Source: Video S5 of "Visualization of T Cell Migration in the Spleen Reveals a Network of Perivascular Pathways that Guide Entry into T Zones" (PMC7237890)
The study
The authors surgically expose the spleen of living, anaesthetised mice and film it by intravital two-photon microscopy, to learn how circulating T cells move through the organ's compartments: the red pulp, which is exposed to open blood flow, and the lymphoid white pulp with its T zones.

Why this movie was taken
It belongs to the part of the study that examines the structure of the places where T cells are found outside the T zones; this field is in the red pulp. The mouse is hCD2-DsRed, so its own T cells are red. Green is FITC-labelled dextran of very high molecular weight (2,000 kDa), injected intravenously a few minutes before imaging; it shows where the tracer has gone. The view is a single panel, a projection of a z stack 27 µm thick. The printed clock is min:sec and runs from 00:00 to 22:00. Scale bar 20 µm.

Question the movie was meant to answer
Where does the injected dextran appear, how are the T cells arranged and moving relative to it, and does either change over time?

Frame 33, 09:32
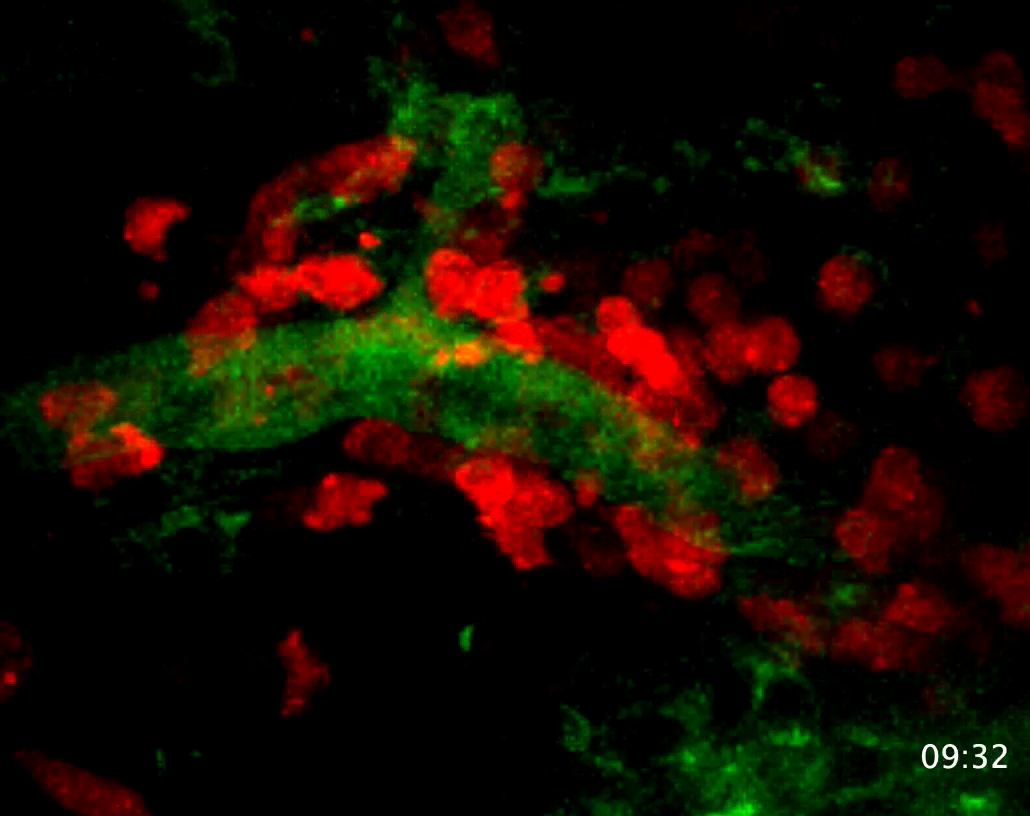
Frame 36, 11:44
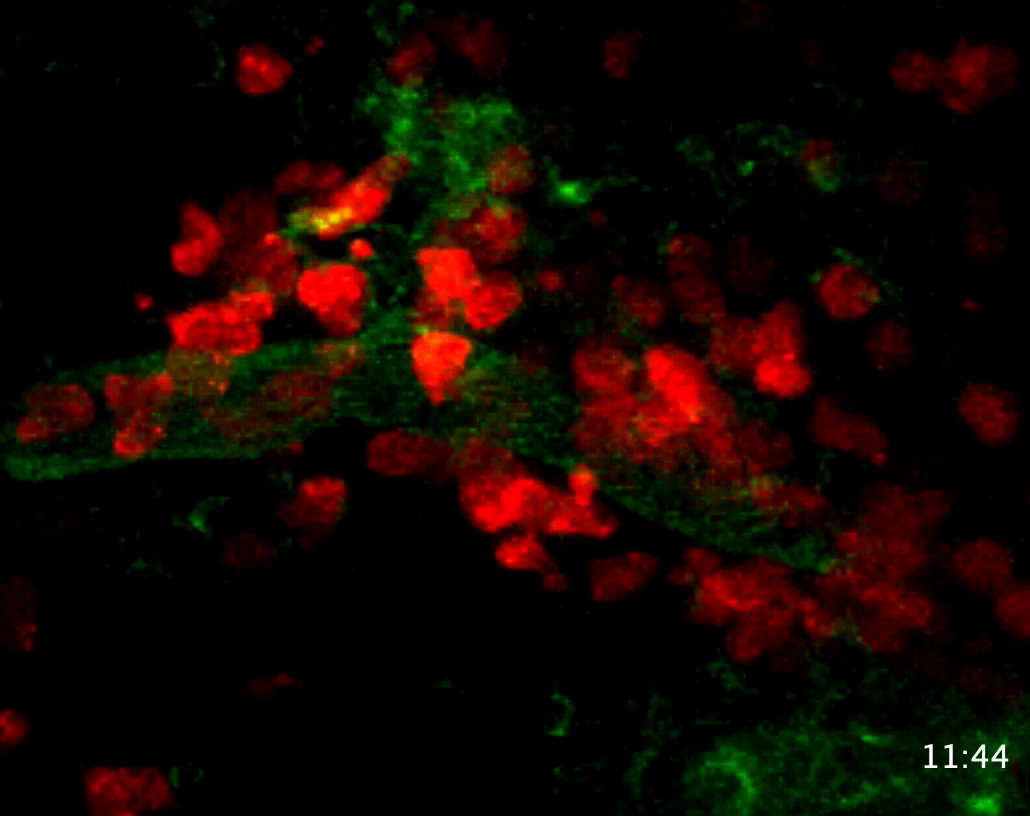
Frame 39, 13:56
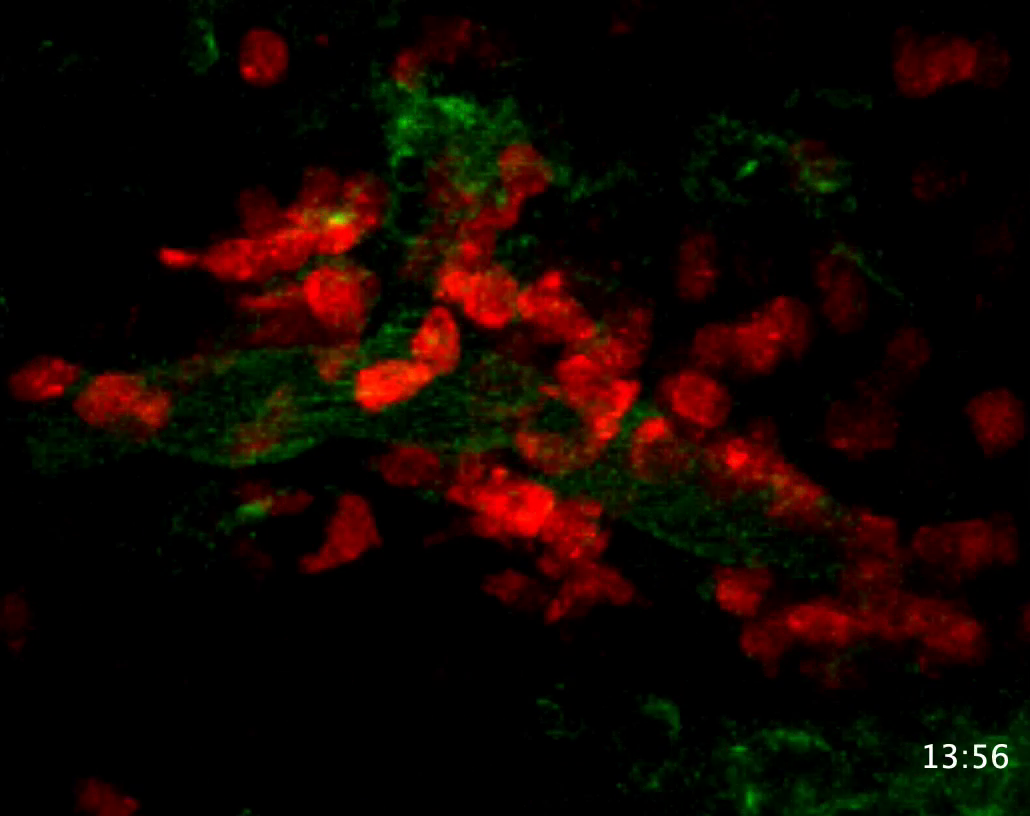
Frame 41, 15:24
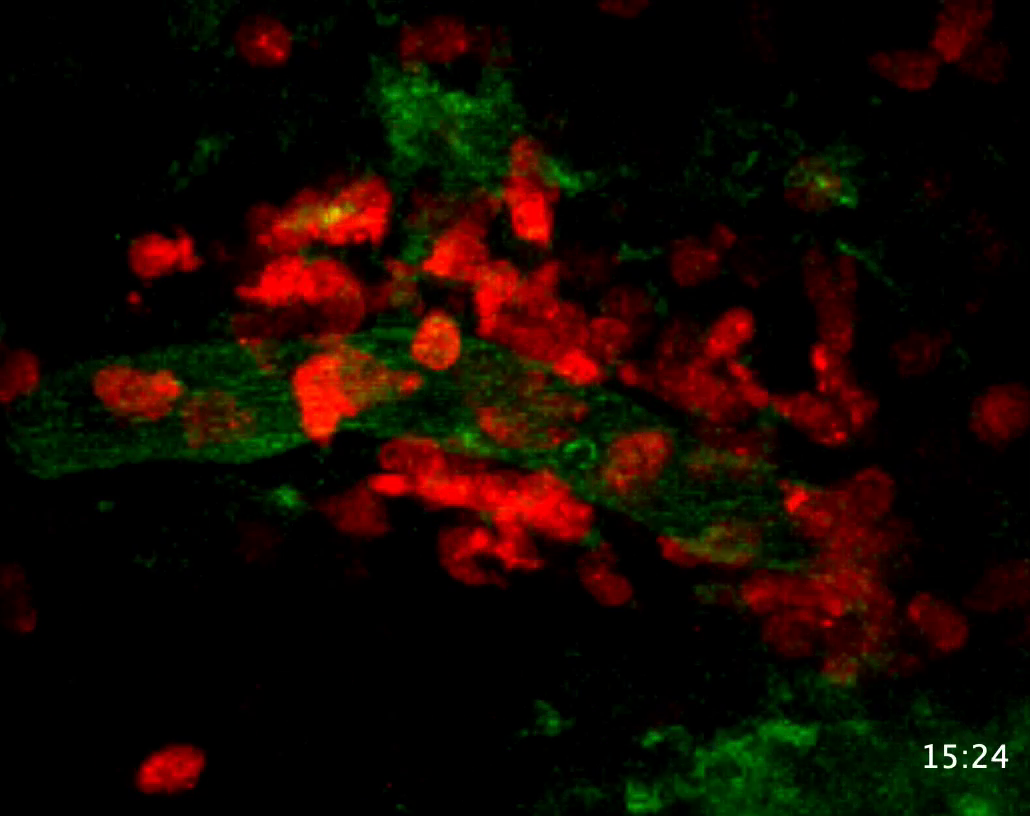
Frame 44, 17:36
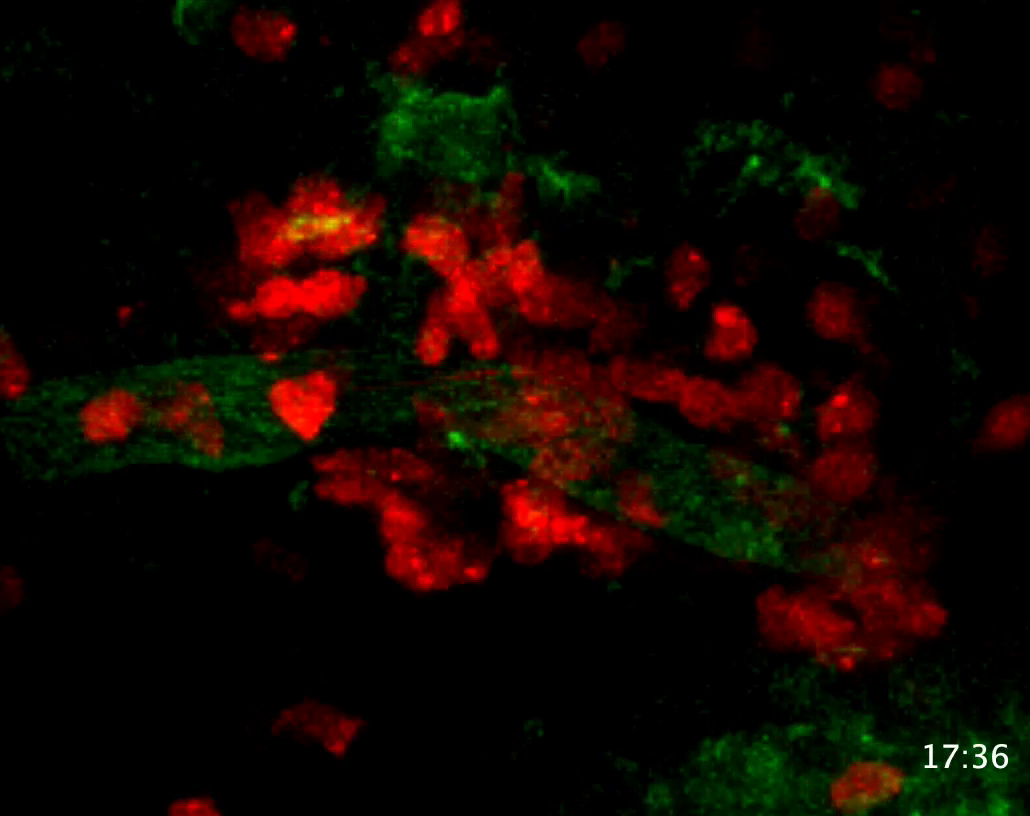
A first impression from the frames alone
The side branch may be a terminal arteriole opening into red pulp, with T cells gathered from its open end back to the parent vessel. When the lumen fills at 08:48 to 09:32, a narrow channel links the sharp-edged vessel to a diffuse, ragged tracer cap. The cap stays visible to 22:00 while the lumen dims strongly. T cells form a wedge-shaped crowd between cap and parent vessel and line up beside the channel at 12:28 to 13:12. In the spleen, terminal arterioles are known to open into cords where large tracers lodge. I infer that the cap may be such an opening and that this crowd joins the place where T cells leave blood to an outer wall they can follow. The notes report the branch but not this reading. A venous tributary draining a cord area would look similar, and no T cell is seen leaving the lumen.

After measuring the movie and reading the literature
Side branch seems to reach trapped tracer patch
In one film of a living mouse spleen, a thin side branch of a T-cell-coated blood vessel runs toward a ragged patch of trapped tracer with T cells packed around it, which fits a small artery ending in the red pulp, but the flow direction and the open end itself were not tested.

The deciding tests could not be run: flow direction, depth of the joint and vessel identity are not in this projection. What follows is one branch in one movie.

The spleen has an open circulation, and the source paper proposes that T cells released from vessel ends in the red pulp climb back along the outside of those vessels. The first reader thought this movie catches such an ending.

Part of the anatomy holds up. At 09:32 a channel about 7 µm wide joins the convex wall of the main vessel and runs roughly 30 µm toward a ragged green cap. It is sharp at 1 of 31 time points. Elsewhere it is faint: brighter than the median neighbouring strip in 26 of 27 testable frames, but the brightest strip in only 16. Its link to the lumen rests on the 09:32 event; 44 seconds earlier the lumen had brightened and the branch had not, and without frames 11 and 33 the two do not correlate significantly.

The cap differs from the lumen. By the end the lumen is at 0.26 of its 09:32 level and the cap at 0.62, and the cap's texture persists and is little streaked. I infer trapped tracer. The cap did not brighten with the branch, so it was either already loaded or not fed by it.

T cells cover 64% of the wedge, against 26% on the opposite side and 6% beyond the cap, and flank the channel on both sides. They were there from the start, and the right-hand wall is nearly as crowded at 55%, so this may simply be part of the general coat. None of this shows arrival through the branch: 42 wedge tracks had no net drift toward the parent (0.23 µm/min, interval -0.17 to 0.61; 18 toward, 15 away). The tracker recovers 1 µm/min but under-reads faster motion. Streaks gave no flow direction. No other movie opened carries dextran.

I put a perfused side branch at 0.7 and an arteriole opening at this cap at 0.4. A cap at another depth, a venous tributary and a gap between cells remain. The idea is the paper's own model (Fig S5), and Fig 3C shows this field with the cap but no comment; its scale bar disagrees twofold with the movie's. Open-ended mouse terminal arterioles are stated in PMC10761324. What is left is an unannotated possible example, worth a depth section and a line scan, no more.

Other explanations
1) Cap is a neighbouring cord or tracer-laden macrophage patch at another depth and the branch passes by. For: no cap flush; ring and corner hold static tracer with no branch seen; 27 µm projection. Against: no dark gap along the axis in frame 33 apart from a T-cell-covered bin. About 0.3.
2) Venous tributary draining a cord. For: direction and markers unknown, would look the same. Against: T-cell coat, which the paper ties to releasing vessels, and Fig S3C shows a vessel without T cells. About 0.15.
3) Not a lumen: tracer on stroma or a gap between T cells. For: weak coupling outside frame 33, streak overlap with flanks. Against: the on-axis rise at frame 33. About 0.15.
4) Drift or focus. Position moved about 20 px between frames 30 and 33; frames 34, 35 and 49 lie within 3 px vertically of frame 33 and are dim. This could mimic part of the frame-33 event; a depth change is not excluded and overlaps with rival 3.

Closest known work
Nearest: PMC7237890 (source; opened), same field and same general model. Left as new: only the pointing out of one branch and cap and the 09:32 event.
PMC10761324 (opened): states that mouse central arterioles branch into open-ended terminal arterioles releasing into marginal sinus and red pulp, and that macrophages take up dextran; B cells, 70 kDa dextran, no T-cell crowd at an arteriole end in the passages read.
PMC8021519 (opened) and PMC9526706 (opened): open, in the latter funnel-shaped, capillary ends in fixed human spleen; sheaths carry B cells and macrophages, not T cells, and are absent in mice.
PMC5805169 (opened): open-ended perifollicular capillaries, human, fixed.
PMC13721799 (opened by keyword): cites the source; no hit for perivascular, arteriole or dextran.
Tadayon 2019, cited by the source, was not found or read.

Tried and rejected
Flow direction from streak angle: medians lie between -2 and +1 degrees in all vessel segments (frames 34-50) while the axis runs from -22 to +24, so streaks follow the scan line and give no direction.
T-cell migration toward the parent: no significant net drift overall; frames 11-31 gave 0.59 (CI -0.04 to 1.15), frames 32-39 -0.49 (CI -1.13 to 0.06), frames 40-50 0.02.
Branch-lumen coupling over the whole movie: not significant without frames 11 and 33.
Cap-lumen correlation: rejected as evidence of connection because an empty area correlates as much.
A first persistence run returned nothing and was repeated.

